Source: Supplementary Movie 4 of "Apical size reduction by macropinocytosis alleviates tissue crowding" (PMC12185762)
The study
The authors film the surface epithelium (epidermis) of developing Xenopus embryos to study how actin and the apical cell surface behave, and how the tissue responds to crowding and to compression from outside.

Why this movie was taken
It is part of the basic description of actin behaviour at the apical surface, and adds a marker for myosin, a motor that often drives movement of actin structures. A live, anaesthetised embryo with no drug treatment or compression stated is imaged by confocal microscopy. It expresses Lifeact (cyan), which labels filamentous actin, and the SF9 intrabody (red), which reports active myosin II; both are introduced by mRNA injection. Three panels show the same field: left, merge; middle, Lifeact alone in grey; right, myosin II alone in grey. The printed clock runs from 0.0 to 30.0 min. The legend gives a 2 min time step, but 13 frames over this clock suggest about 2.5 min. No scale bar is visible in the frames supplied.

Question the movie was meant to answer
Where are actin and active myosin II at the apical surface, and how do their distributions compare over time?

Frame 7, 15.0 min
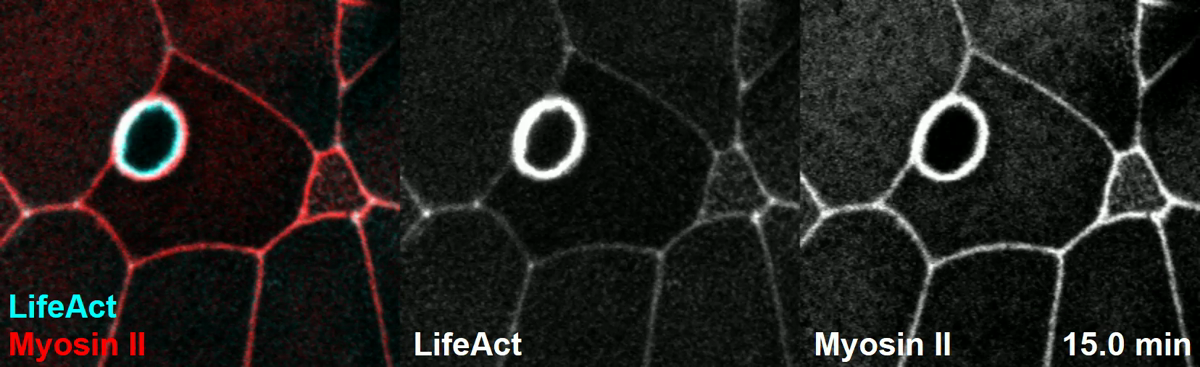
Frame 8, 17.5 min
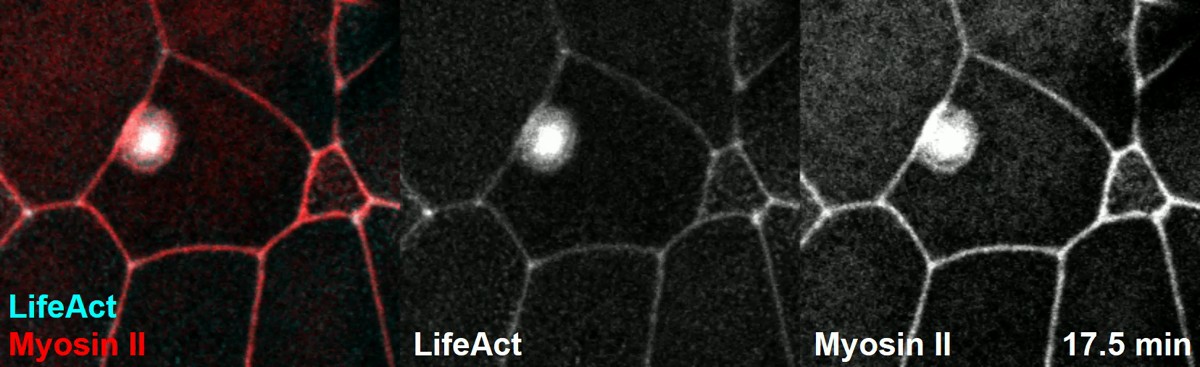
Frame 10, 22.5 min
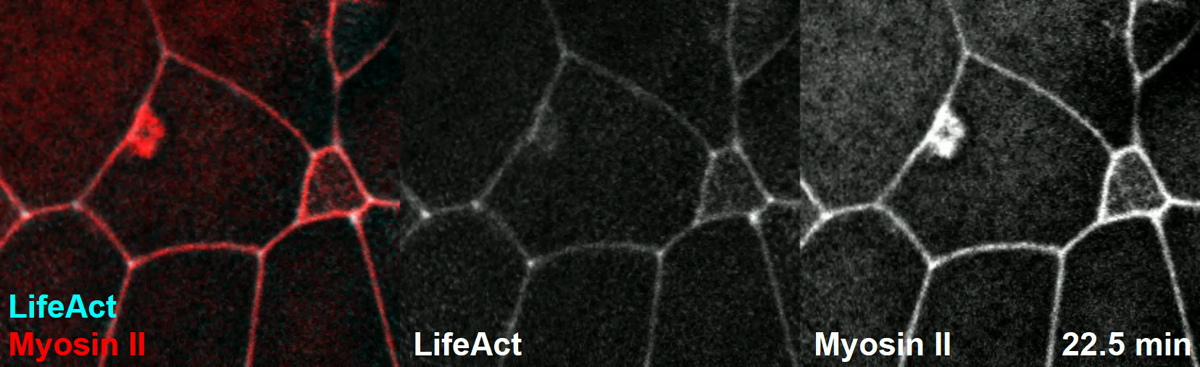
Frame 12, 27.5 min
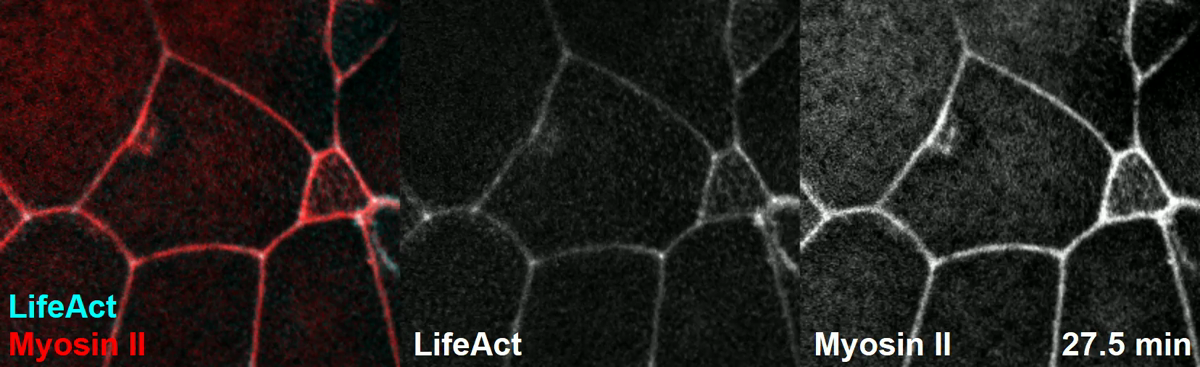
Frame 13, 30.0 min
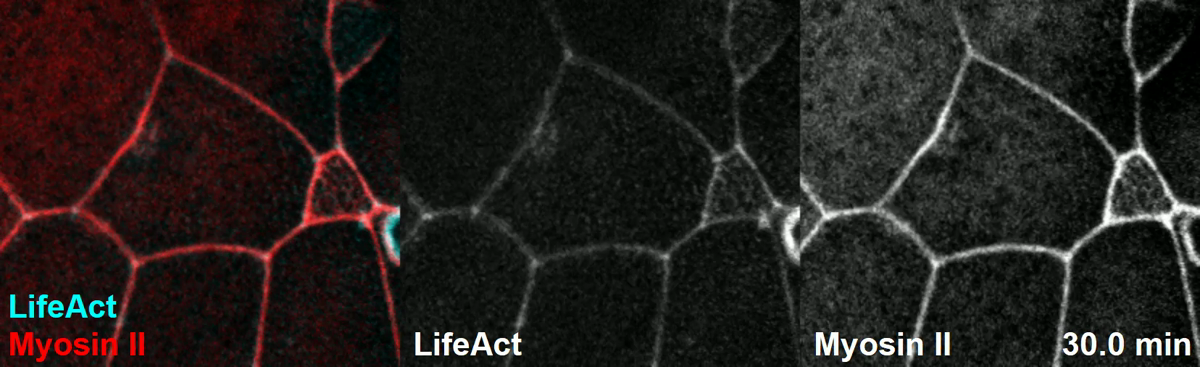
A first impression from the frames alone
One ring leaves a lasting apical loss and a bowed border. Seen: the apex loses about 12% by 15 min and is still about 14% below its 10 min size at 30 min. The border stays bowed inward after F-actin has gone and SF9 has nearly cleared. Inference: not simple elastic recoil; membrane removal or junction remodelling may ratchet the apex smaller. If so, single events could tune cell area and let a neighbour expand, linking rings to relief from crowding.

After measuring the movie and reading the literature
Membrane-gulping frog skin cell stays smaller afterwards
After one large gulp at its surface, one filmed frog skin cell stayed about 14% smaller for the remaining 15 minutes of the movie; such shrinkage is the source paper's own main result, and in a longer movie of the same study two of the three cells that could be followed past 40 minutes had grown back.

Two checks went against the wider claim. A lasting loss was not general: in Supplementary Movie 3, 2 of the 3 hosts that could be followed past 40 min grew back. A lasting bowed border was not found at any of 6 host borders there. Membrane uptake in the Movie 4 event itself cannot be tested, because it carries no dextran or membrane dye.

Within Movie 4 the first reader saw correctly, in one cell and one event. The central apex is steady for 10 min. As an actin and SF9 ring closes against its upper-left border it loses about 12%, and at 30 min it is still about 14% below its 10 min size. Five tracing settings agree, and nearby cells grow slightly instead of shrinking. The border ends bowed 12-14 px inward. It shortens about 10% at 20 min and is nearly back to its length at 30 min while the area loss remains. Several neighbours share the lost ground, approximately measured.

The shrinkage repeats: 1 of 1 host in Movie 2, with weak borders, and 5 of 5 in Movie 3, to 0.90-0.93 of starting size relative to controls. None of 66 pseudo-events in control cells fell below 0.967.

This is the source paper's main result. It reports area loss against control cells (43 in total), correlation with ring size, junction shortening, raised tension nearby, dextran and membrane uptake, no uptake of cadherin or ZO-1, and neighbours gaining area. Under compression, isolated cells shrink similarly. The Movie 4 field appears as its Fig. 1j. Membrane removal and relief of crowding are therefore right but already published.

The 'ratchet' is only partly supported. Host A recovers in 5 of 5 segmentation settings and B in 4 of 5; O stays near 0.93; C and D were still small when filming ended. A was only at 0.94 just before its neighbour B began its own event, so B may have pulled A back. Control cells themselves drift by several per cent over an hour. The recovery is thus seen in few cells of one embryo, and its cause is unknown. It agrees with the paper's word 'reversible'; Fig. 5 follows compressed tissue to 60 min but not single-cell recovery.

Nearest other work: Hydra macropinocytosis without apparent apical shrinkage, and endocytosis as a ratchet in apical constriction.

Verdict: real, but the paper's own finding. The time and means of area recovery remain open.

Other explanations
(1) Artefact of drift, focus or ring glare: 3%. Loss outlasts the glare, tracings agree, nearby cells do not shrink. (2) Actomyosin contraction without membrane loss as sole cause of the lasting loss: about 5%. For: SF9 surrounds the ring, and the paper's Blebbistatin abolishes events. Against: loss outlives most SF9 signal. Not separable in Movie 4. (3) Junction removal or permanent junction remodelling: low. The paper saw no cadherin or ZO-1 uptake; the border re-lengthens in Movie 4, and in Movie 3 the ring-side span drops then returns at the A-B, B-J and O-E borders but not by film end at the C-T, D-E or D-P borders. (4) Neighbours expanding by themselves: may contribute; onset at ring closure argues against it as the trigger. (5) Permanent ratchet: disfavoured by A and B, favoured by O; C and D undecided.

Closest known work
PMC12185762 (source; opened): same result with statistics; stops at 15 min for single hosts and does not measure bow. PMC10916863 (Hydra macropinocytosis, Mol Biol Cell 2024; opened, keyword passages): similar actin-ring constitutive macropinocytosis inhibited by stretch; differs in reporting no apparent decrease in apical area, attributed to matched membrane insertion. PMC12005724 (eLife 2025; opened, passages): simulation and discussion of endocytosis as a ratchet in apical constriction; no single macropinocytic events. PMC8061695 (review; opened, passages): ratchets and E-cadherin endocytosis in irreversible cell shape change. PMC5589913 and PMC3753550: search abstracts only, not opened. What is left as new: only a provisional recovery time course in a few hosts.

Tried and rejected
Lasting bow as a general feature: rejected on present evidence. At six host borders in Movie 3 (A-B, B-J, C-T, D-E, D-P, O-E) mean bow at +20-30 min changed by less than 0.5 px on spans of 25-65 px, within the range of control borders; A-B had a transient +0.8 px that was gone by 20-30 min, and O-E swung with ring glare. Movie 4's change is about 4% of the chord, which would be 1-2.5 px there; the method was not run on a known lasting bow at that resolution, so small bows could be missed. Movie 2 area uses weak Lifeact borders and outlines that leak in early frames and next to the ring. First Movie 3 tracking run gave no output. Automatic over-segmentation rejected. Cells H, I, L, M, Q, W, X leaked and were dropped. Setting without the edge term made some control outlines leak (0.77 to 1.6). Long-term controls drift unevenly: 0.98-1.13 in the default setting at 30-86 min, so 'about 1.00' carries several per cent uncertainty. Movie 7 is cropped too tightly for area.

